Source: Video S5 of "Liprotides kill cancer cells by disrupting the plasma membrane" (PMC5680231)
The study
The authors treat cultured human cancer cells with liprotides, complexes of the milk protein alpha-lactalbumin and oleic acid, and test how these act on the cells and whether extracellular calcium and the membrane repair protein annexin A6 matter.

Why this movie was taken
It is the with-calcium half of a pair filmed with and without calcium in the medium. MCF7 breast carcinoma cells in calcium-containing medium receive 52 µM lip80 (liprotide prepared at 80 °C) at time 0; a related figure legend gives 42 µM, so the exact dose is unsure. Green is FM1-43, a dye that binds plasma membrane. Red is Hoechst-33258, a DNA dye that essentially cannot cross an intact plasma membrane. Both dyes are in the medium from before treatment. Single panel, widefield fluorescence, 20x objective, one frame every 15 s; the printed clock (min:s) runs from 00:00 to 35:15. No scale bar.

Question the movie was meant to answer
Does the staining of the cells by each dye change after lip80 is added with calcium present, and if so when, where and in how many cells?

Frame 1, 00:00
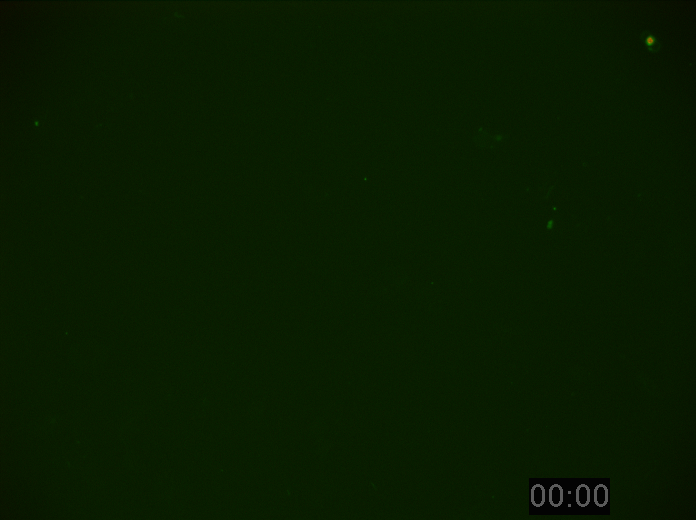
MCF7 breast carcinoma cells depend on the plasma membrane to keep ions and large or charged molecules apart, including a steep calcium gradient: roughly millimolar outside and about 100 nM inside. Lip80 brings oleic acid, held by partly unfolded alpha-lactalbumin, to that membrane, where fatty acid and protein probably disturb lipid packing together; the related complex HAMLET made negatively charged vesicles leak when free oleic acid did not (PMC2826418). Calcium entering through a lesion can recruit annexins, and MCF7 cells depleted of annexin A6 resealed laser wounds less well (PMC5696365), but sustained entry can itself kill. With calcium present, both outcomes are possible here.

The two dyes report different steps. FM1-43 fluoresces when it inserts into lipid; it normally stays in the outer leaflet, but through a breach it can reach the abundant internal membranes and brighten the cell. Hoechst brightens on DNA, so a stained nucleus suggests the barrier has failed.

At time 0 no attached cell has clearly let Hoechst in, which fits intact membranes. Surface FM1-43 is barely above the medium, but single cells and groups can just be made out. One small, compact body carries both dyes and is probably a cell that died before lip80 could act. Many of the other FM1-43 specks lie on or beside these faint cells, so they are probably endosomes or adhering membrane rather than free debris.

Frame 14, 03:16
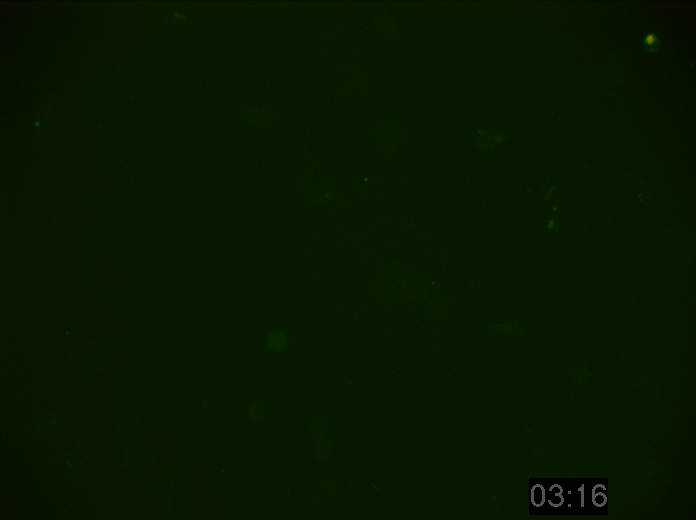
The MCF7 cells are slowly gathering more FM1-43 across the whole field, while their membranes still keep most Hoechst out. The faint patches present from the start gain contrast: FM1-43 around the nuclei roughly doubles by 03:16 although the medium's glow falls by about a tenth, so this is more than easier viewing. No new nucleus clearly stains. Lip80's oleic acid may be loosening lipid packing so that the surface takes up more dye, FM1-43 may simply still be equilibrating with the surface, or small lesions may be letting a little reach internal membranes. The signal is too weak to separate these. Gross rupture within three minutes is unlikely for most cells.

The brightest new round body enters from the lower edge just after 02:00 and crosses the field, covering less distance in each frame. It is probably a detached, out-of-focus cell or particle carried by medium that is still settling after the addition, rather than an attached cell responding.

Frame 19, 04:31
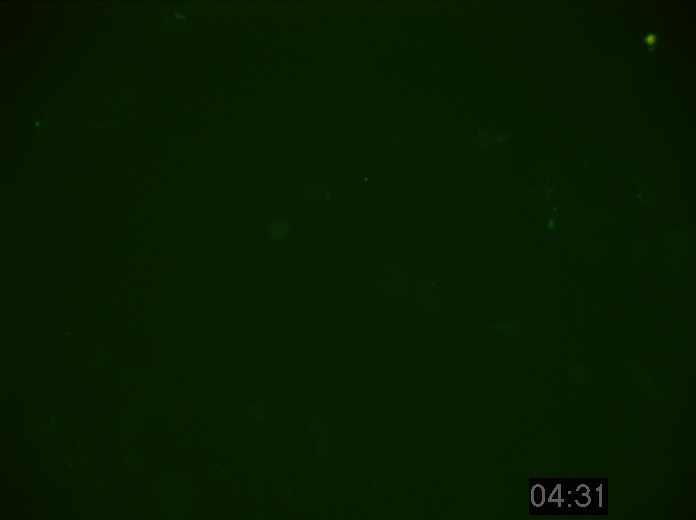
The MCF7 cells still hold most of their barrier 4.5 min after lip80. No new nucleus is clear by eye, but over about a minute of frames a trace of Hoechst is just separable at nuclear positions in a few cells, such as the small rounded cell in the lower field and cells near the right-hand specks. FM1-43 creeps up by about a fifth, roughly half of which could come from the medium's rising glow.

FM1-43 and Hoechst are similar in size, so a lasting hole that admits one should admit the other. FM1-43 with only a trace of Hoechst therefore leans toward dye in the outer leaflet or taken up by endocytosis, which would suit the speckled cell, rather than open lesions. Brief lesions that calcium-dependent repair reseals could still go unseen.

The round body keeps drifting with little change in brightness but is slowing, by about 40% since 03:16. That fits a floating cell or particle carried by a decaying current.

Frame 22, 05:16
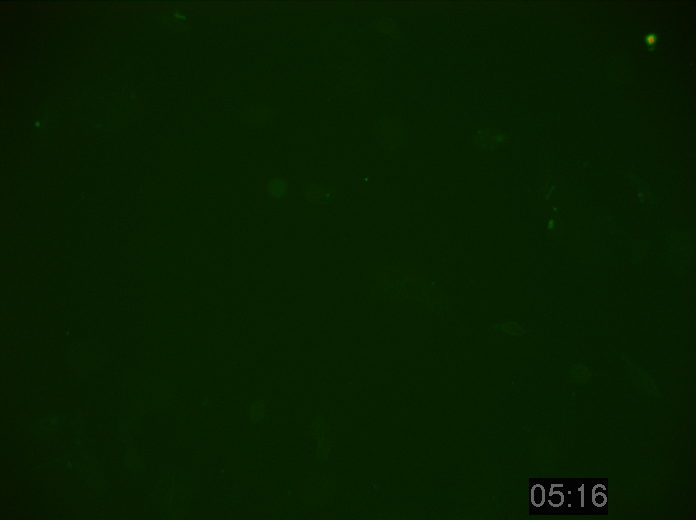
The MCF7 cells are probably still gaining FM1-43 slowly, and their nuclei no longer exclude Hoechst completely: averaged over the frames around 05:00, faint nucleus-sized spots mark many cells, including the central group and the cells near the right-hand specks, although none is obvious in a single image. So widespread a trace suits a slow entry shared by many cells, not rupture of single ones.

Several patches now have recognisable shapes, including a spindle-shaped cell with a faint outline, a rounder cell below it, a long, thin cell nearby and a spread central group with brighter lines inside, probably where its cells touch. These outlines suggest that at least part of the dye lies in the plasma membrane, as expected if oleic acid from lip80 is making the outer leaflet more accepting of FM1-43.

The gain in FM1-43 is small, and much of it comes with a step in the medium's glow just after 04:31, so it is weak evidence for a membrane response and none for lasting rupture.

The drifting body passes beside an attached cell without either changing, so it remains probably a floating cell or particle.

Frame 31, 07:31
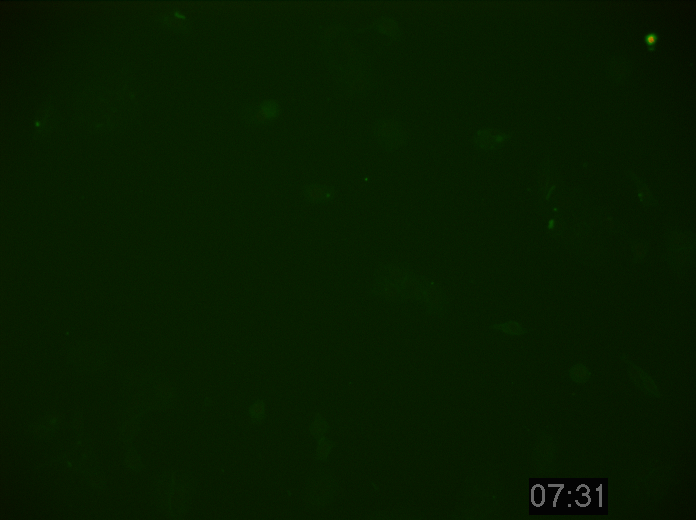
The MCF7 cells are still taking up FM1-43, gradually and nearly all together: around the nuclei it rises by about a quarter between 05:16 and 07:31 while the medium's glow falls by about a tenth, so the gain is more than contrast. The spindle cell, the rounder cell below it and the long, thin cell stand out better, and the speckled cell in the upper field now shows a smoother, rounded body around its bright spots.

Hoechst is no longer wholly excluded. Very faint nucleus-sized spots become separable in most cells when these frames are taken together, strongest in the rounder cell, the small rounded cell in the lower field and the cell with a bright spot at its edge. Each is only a few per cent as bright as the already dead body, so entry is slow.

Smoother FM1-43 means endocytosed vesicles alone no longer explain the speckled cell. Its dye may be spreading over the surface or reaching internal membranes through small, brief lesions; widefield imaging cannot tell. No cell brightens abruptly, which argues against large, lasting lesions so far.

The drifting body now overlaps a faint attached cell, so the brightness there is not that cell's response.

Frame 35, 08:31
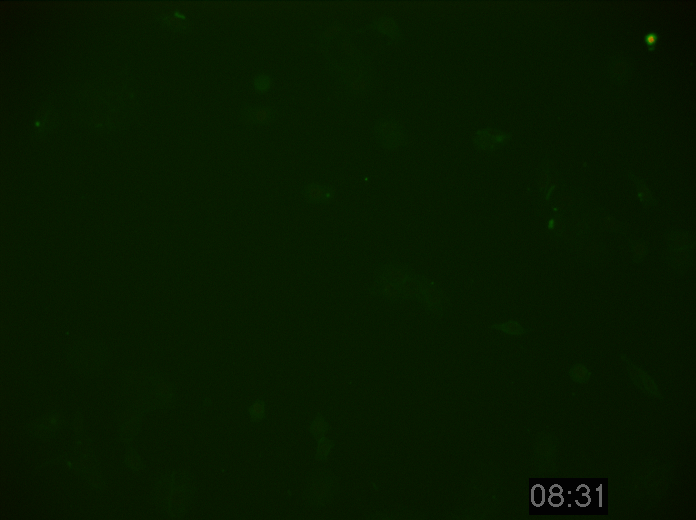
The MCF7 cells continue their slow, shared response, with no abrupt loss of barrier in any of them by 08:31. FM1-43 hardly gains over this minute, and the medium's glow dims again, so the slightly clearer outlines of the speckled upper cell, the spindle cell and the two small adjoining cells in the lower field are mostly contrast.

Hoechst is faintly present on the DNA of most cells. Four stand out: the cell with a bright spot at its edge, the cell just exposed by the drifting body, the rounder cell below the spindle cell and the small rounded cell in the lower field. Their spots are compact and nucleus-sized over several frames, so they are more than noise, yet only about a twentieth as bright as the dead body. A graded change across many cells suits a gradual effect of lip80's oleic acid on the membrane, or slow dye passage, better than sudden rupture of single cells.

The drifting body has moved off the attached cell it overlapped, exposing that cell as only faintly stained by FM1-43. This confirms that the earlier brightness there was not its response.

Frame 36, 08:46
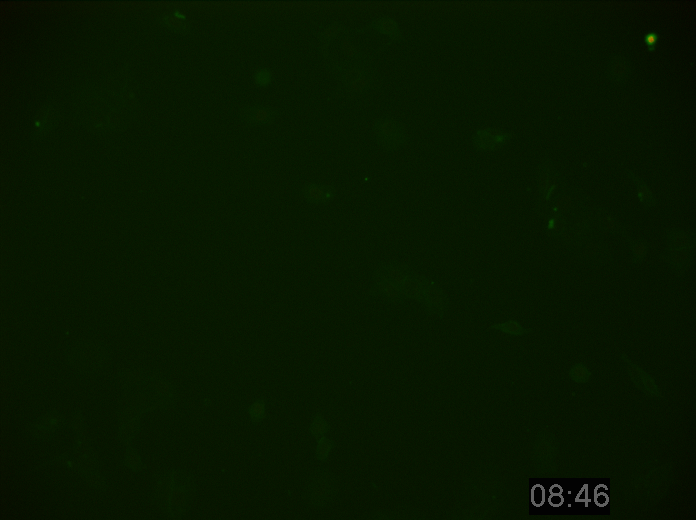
The MCF7 cells did not visibly change in these 15 s: the same cells carry the same weak FM1-43, and no cell newly brightens in either dye. Slightly softer outlines and specks, as in the speckled upper cell, come with a small dimming of the medium and suggest a focus or illumination shift rather than loss of dye.

The faint Hoechst persists in the same places, led by the cell just exposed by the drifting body, the small rounded cell in the lower field and the cell with a bright spot at its edge. Its nuclear size and its slow growth over the preceding minutes make autofluorescence an unlikely explanation, although it is still too weak to see well in one image. A large, lasting lesion would be expected to let Hoechst build up on DNA within minutes, so these cells admit it only slowly, or leak briefly and reseal.

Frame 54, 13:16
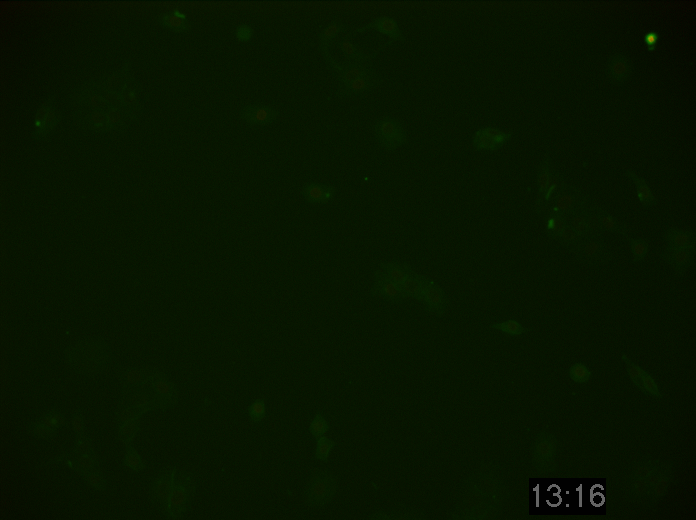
Most MCF7 cells are slowly admitting Hoechst, and a few now do so visibly. Between 08:46 and 13:16 nuclear Hoechst roughly doubles in the typical cell and nearly triples in the cell once covered by the drifting body, which is the strongest and shows a compact, nucleus-sized spot by about 10:16. The small rounded cell in the lower field, the cell with the bright edge spot and the rounder cell below the spindle cell follow; a cell in the group near the top is clear by about 12:31. Even the leader reaches only about an eighth of the dead body's level.

This growth on DNA rules out constant autofluorescence. It favours slow leakage, but not only through lesions: in cervical cancer cells Hoechst-33258 barely entered untreated cells in 20 min, yet a rise in cytosolic calcium opened a route for it that excluded propidium iodide (PMC7948979). No untreated cells are shown here.

FM1-43 also rises by more than a third around the nuclei, beyond what the darker medium explains; the speckled upper cell is clearest. Lip80's oleic acid may be producing small or short-lived lesions, perhaps limited by calcium-dependent repair, but neither is visible. No cell fills abruptly.

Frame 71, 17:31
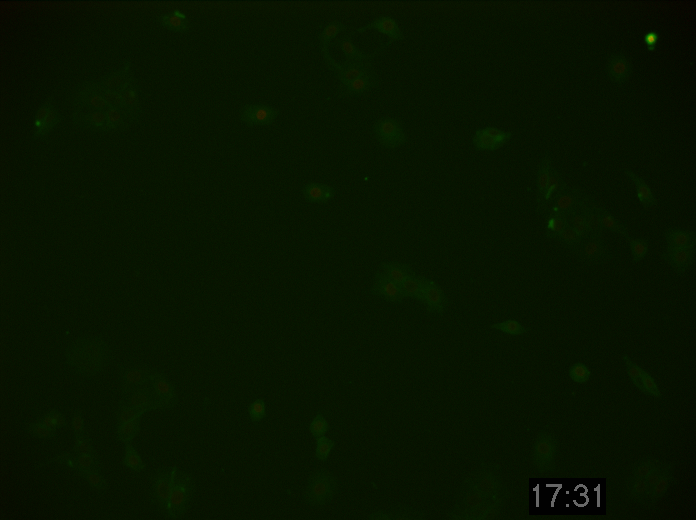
Hoechst entry deepens in nearly all MCF7 cells together rather than spreading from a few: between 13:16 and 17:31 nuclear Hoechst about doubles in the typical cell. The cell once covered by the drifting body pulls ahead, rising nearly threefold, and is now clearly the brightest attached nucleus; the small rounded cell in the lower field and the cell with the bright edge spot come next at about half its level. Nuclei of the broad central group, the cells around the right-hand specks, the group near the top, the long, thin cell and the lower-left cells cross into easy view one after another, because they started at different levels, not because each began to leak only now.

FM1-43 rises by about a quarter in the same cells, around the nuclei, so surface insertion alone is a less complete explanation; some dye may be reaching internal membranes. No cell fills abruptly, which suits small or intermittently resealed lesions from lip80's oleic acid. Such near-parallel, gradual staining also keeps Hoechst passage through otherwise intact membranes possible, at least in the weakest nuclei.

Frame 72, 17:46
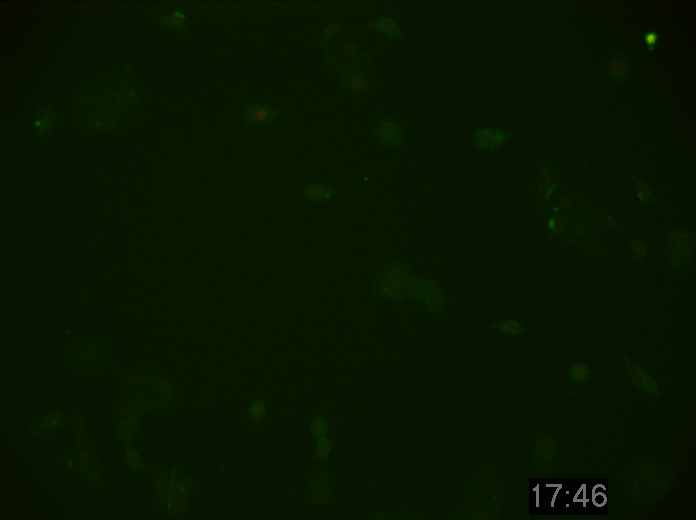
The MCF7 cells did not visibly change over these 15 s. The same nuclei hold about the same weak Hoechst, led by the cell once covered by the drifting body, and no cell gains a new nuclear signal or a sudden flush of FM1-43. The slight lift in FM1-43 around the cells near the right-hand specks comes with a similar lift in the medium's glow, and the nuclei look a little softer, so it is not evidence of new dye entry.

This fits a leak that builds over minutes, too slow to register between neighbouring frames, rather than wide rupture. The cells also keep their spread, spindle or rounded shapes, with no visible swelling or blebbing. They are therefore probably still controlling their volume despite the Hoechst on their DNA, as expected if any lesions made by lip80's oleic acid are small or reseal. Slow Hoechst passage through intact membranes would look the same.

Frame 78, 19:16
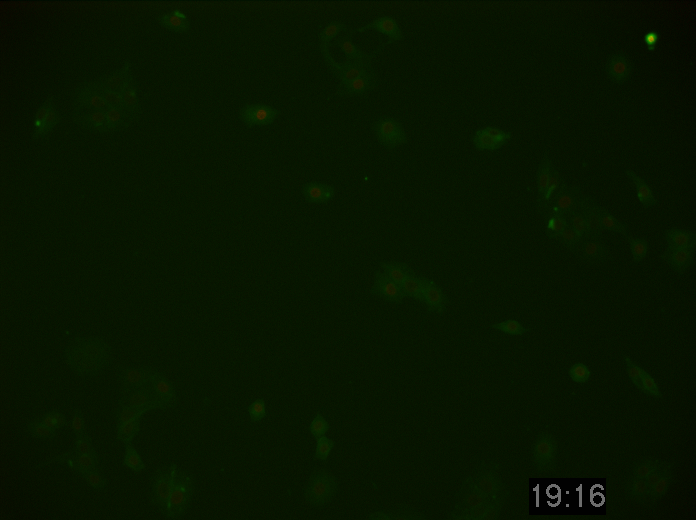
The MCF7 cells keep admitting Hoechst, slowly but measurably even over these 90 s. Nuclear Hoechst rises by about a quarter in the typical cell and by over a third in the cell once covered by the drifting body, with no step in the medium's glow to explain it. The broad central group, the cells near the right-hand specks and a faint spread group in the lower right are clearer too. The large speckled patch in the upper left now shows several nuclei, so it is a cluster of cells rather than one.

FM1-43 also gains, by about an eighth in the typical cell and a third in the leading cell, so the two dyes rise together most clearly where Hoechst rises fastest. That suits a leakier membrane in the leading cell better than passage of Hoechst alone. In the other cells small or intermittently resealed lesions from lip80's oleic acid remain possible, but near-parallel, weak staining fits slow Hoechst passage through intact membranes about as well. The cells keep their shapes, giving no sign of swelling or lysis.

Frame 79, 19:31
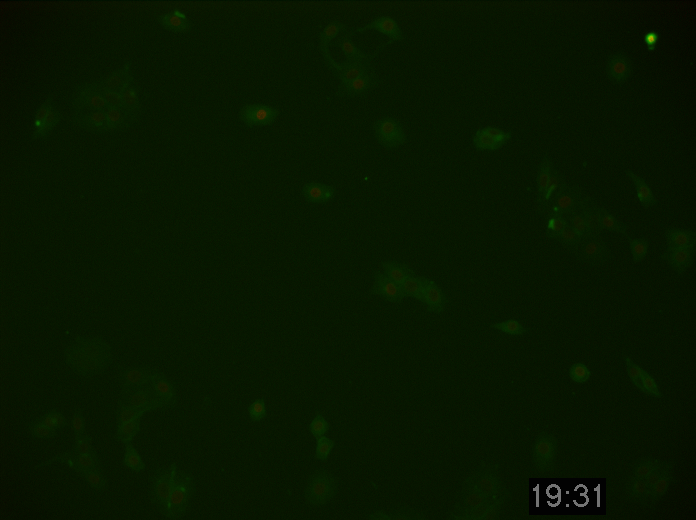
The MCF7 cells did not visibly change their permeability over these 15 s. The nuclei that already held Hoechst keep about the same weak signal, still led by the cell once covered by the drifting body, and no cell suddenly fills with either dye. The slightly stronger FM1-43 in the spindle cell and its neighbours comes with a similar lift in the medium's glow, and fine processes in the lower-left cells look crisper, so focus and background explain it better than new dye entry.

The long, thin cell contains two faint Hoechst-positive nuclei, so it is probably two closely apposed cells or one binucleate cell. Both nuclei stain similarly. The rounder cell nearby keeps FM1-43 around a central nucleus and a smooth outline without blebs. That steadiness fits slow entry through small or resealing lesions, or slow Hoechst passage through intact membranes, and argues against lysis in this interval.

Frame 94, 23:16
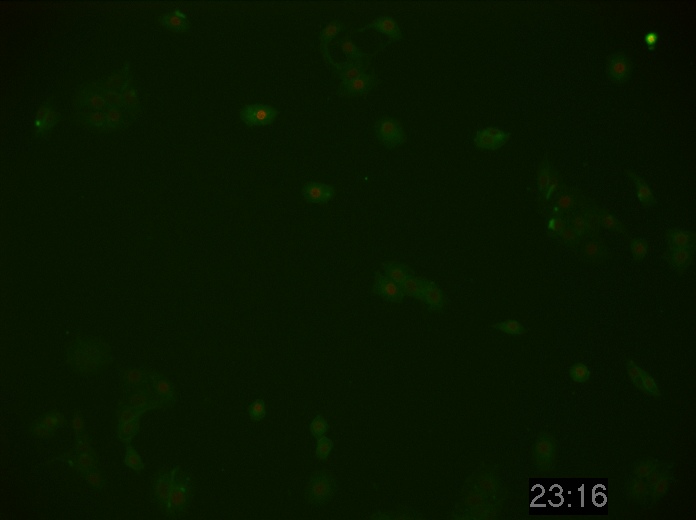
One MCF7 cell is losing its barrier well ahead of the rest. In the cell once covered by the drifting body, Hoechst nearly doubles on the DNA between 19:31 and 23:16, climbing fastest around 20:15 to 21:15, and FM1-43 strengthens by about two thirds around the nucleus over the same minutes. By 23:16 its nucleus is about as bright as the body stained from the start.

The others are not standing still. Nuclear Hoechst rises by about half in the typical cell, and by more in the central group's strongest nucleus and in the isolated cell near the dead body. The cell with the bright edge spot remains second to the leader. FM1-43 rises by about a quarter in the typical cell, so slight focus shifts cannot account for the gain.

Both dyes rising together suggests the leader's membrane leaks more than its neighbours', with FM1-43 probably reaching internal membranes. That favours lesions from lip80's oleic acid over Hoechst passage through an intact membrane, at least in this cell; the weakest nuclei remain ambiguous. Its course over minutes and unchanged shape still argue against gross rupture. Calcium-dependent repair might be keeping most cells behind it, but this is a guess.

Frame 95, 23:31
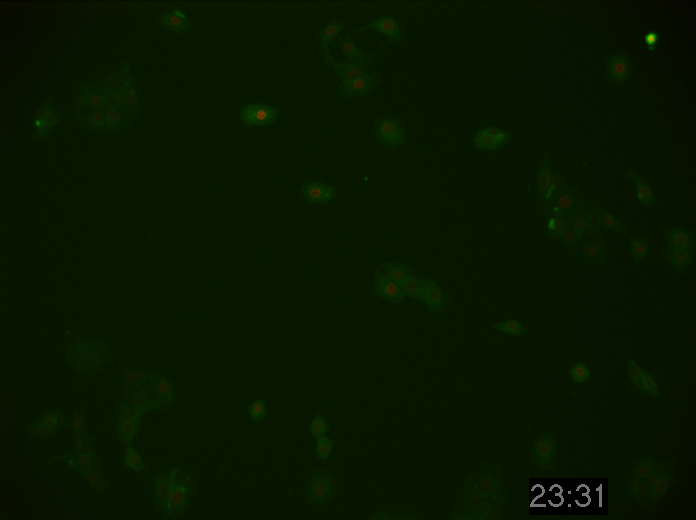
The MCF7 cells did not visibly change their permeability in these 15 s. The cell once covered by the drifting body still leads, with about the same Hoechst on its DNA. Its FM1-43 looks marginally stronger across the cell body, but neighbouring cells and the medium lift slightly too, so this is within the flicker between frames. No other cell joins it, and the central group still holds one clearer nucleus beside weaker ones.

The leading cell's nucleus remains round, similar in size to its neighbours' and unevenly stained, as expected of chromatin that has not collapsed. It therefore does not yet resemble the compact body stained from the start. Hoechst here reports a leaky membrane rather than completed death; the cell may be losing its barrier faster than it can reseal lesions made by lip80's oleic acid, though resealing itself is not visible.

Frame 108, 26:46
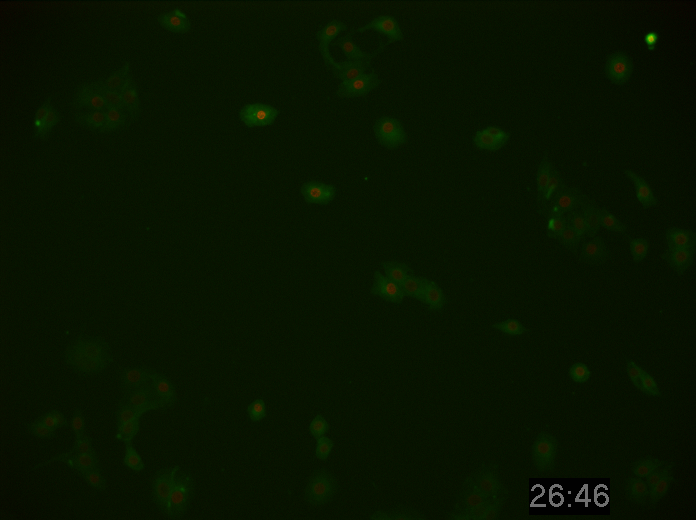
The MCF7 cells keep taking up both dyes, and the rest are catching up with the leading cell. Nuclear Hoechst rises by about a third in the typical cell between 23:31 and 26:46, and by about half in the cell with the bright edge spot, the central group's strongest nucleus, the isolated cell near the dead body and the lowest cell of the group near the top. Slight sharpening cannot explain gains of that size.

In the cell once covered by the drifting body, Hoechst rises more slowly than before, by about a quarter, and now exceeds the level of the dead body. Its DNA is probably nearing equilibrium with the dye supply, so the slowing need not mean that the cell has resealed. Its FM1-43 still grows by a third although the medium darkens slightly, which argues that its membrane remains leaky, with dye probably reaching internal membranes. The nucleus stays round and uncollapsed.

Small lesions from lip80's oleic acid, partly balanced by calcium-dependent repair, could give this pace in the other cells, but repair is not visible. With no swelling or blebbing, most cells probably still control their volume. Slow Hoechst passage through intact membranes remains possible in the weakest nuclei.

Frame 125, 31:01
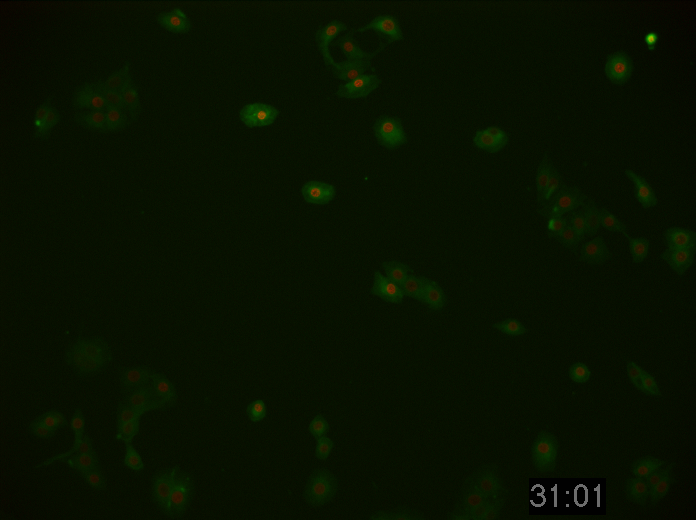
The MCF7 cells take up both dyes faster in absolute terms, still without abrupt loss in any one cell by 31:01. Nuclear Hoechst rises by about half in the typical cell after 26:46 and nearly doubles in the isolated rounded cell beside the upper group; about six cells now exceed half the leader's level. In the leader, the cell once covered by the drifting body, Hoechst levels off, as expected if its DNA holds nearly all the dye it can at this supply. Its FM1-43 rises by a further quarter or more and looks granular in the cytoplasm, as expected if it is reaching internal membranes through a leak or by endocytosis.

The cell with the bright edge spot, the leader's nearest isolated neighbour, gradually fills the notch in its outline, and FM1-43 in its cytoplasm rises toward the level of its spot. This probably reflects slow reshaping of membrane; its area hardly changes and it shows no blebs. In the lowest cell of the group near the top, the nucleus brightens and contracts by about a tenth, possibly early chromatin condensation.

Thirty-one minutes without visible lysis suits small lesions from lip80's oleic acid, perhaps limited by calcium-dependent repair, but slow Hoechst passage through intact membranes is still not excluded in the weakest nuclei.

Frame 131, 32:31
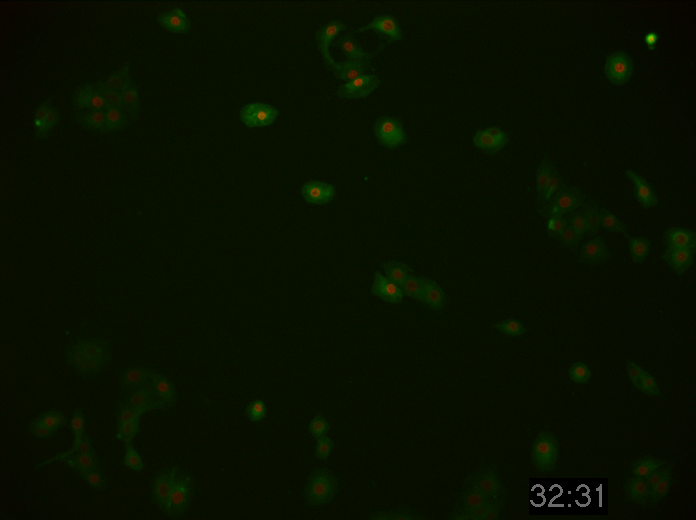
The MCF7 cells keep taking up Hoechst over these 90 s: it rises by about 15% in the typical nucleus, and over 10% in nearly all of them, without a step in the medium's glow. The cell once covered by the drifting body is the exception, having levelled off in Hoechst while its FM1-43 still gains slightly. No cell blebs or detaches.

The standing differences between cells are also informative. In the central group, one nucleus holds two to four times the Hoechst of those of touching cells in the same medium, so dye supply cannot explain it. The speckled upper cell body has two unequal nuclei, so it is either two apposed cells or binucleate; the stronger holds about a typical amount of Hoechst, while FM1-43 around it is about twice the typical level. Across the field the two dyes do tend to be high in the same cells, so this one departs from the trend, and some of its FM1-43 may lie in surface or endocytosed membrane. Stronger nuclei probably belong to cells with more lesions from lip80's oleic acid or poorer resealing. Differences in DNA content, chromatin state or cell thickness could contribute.

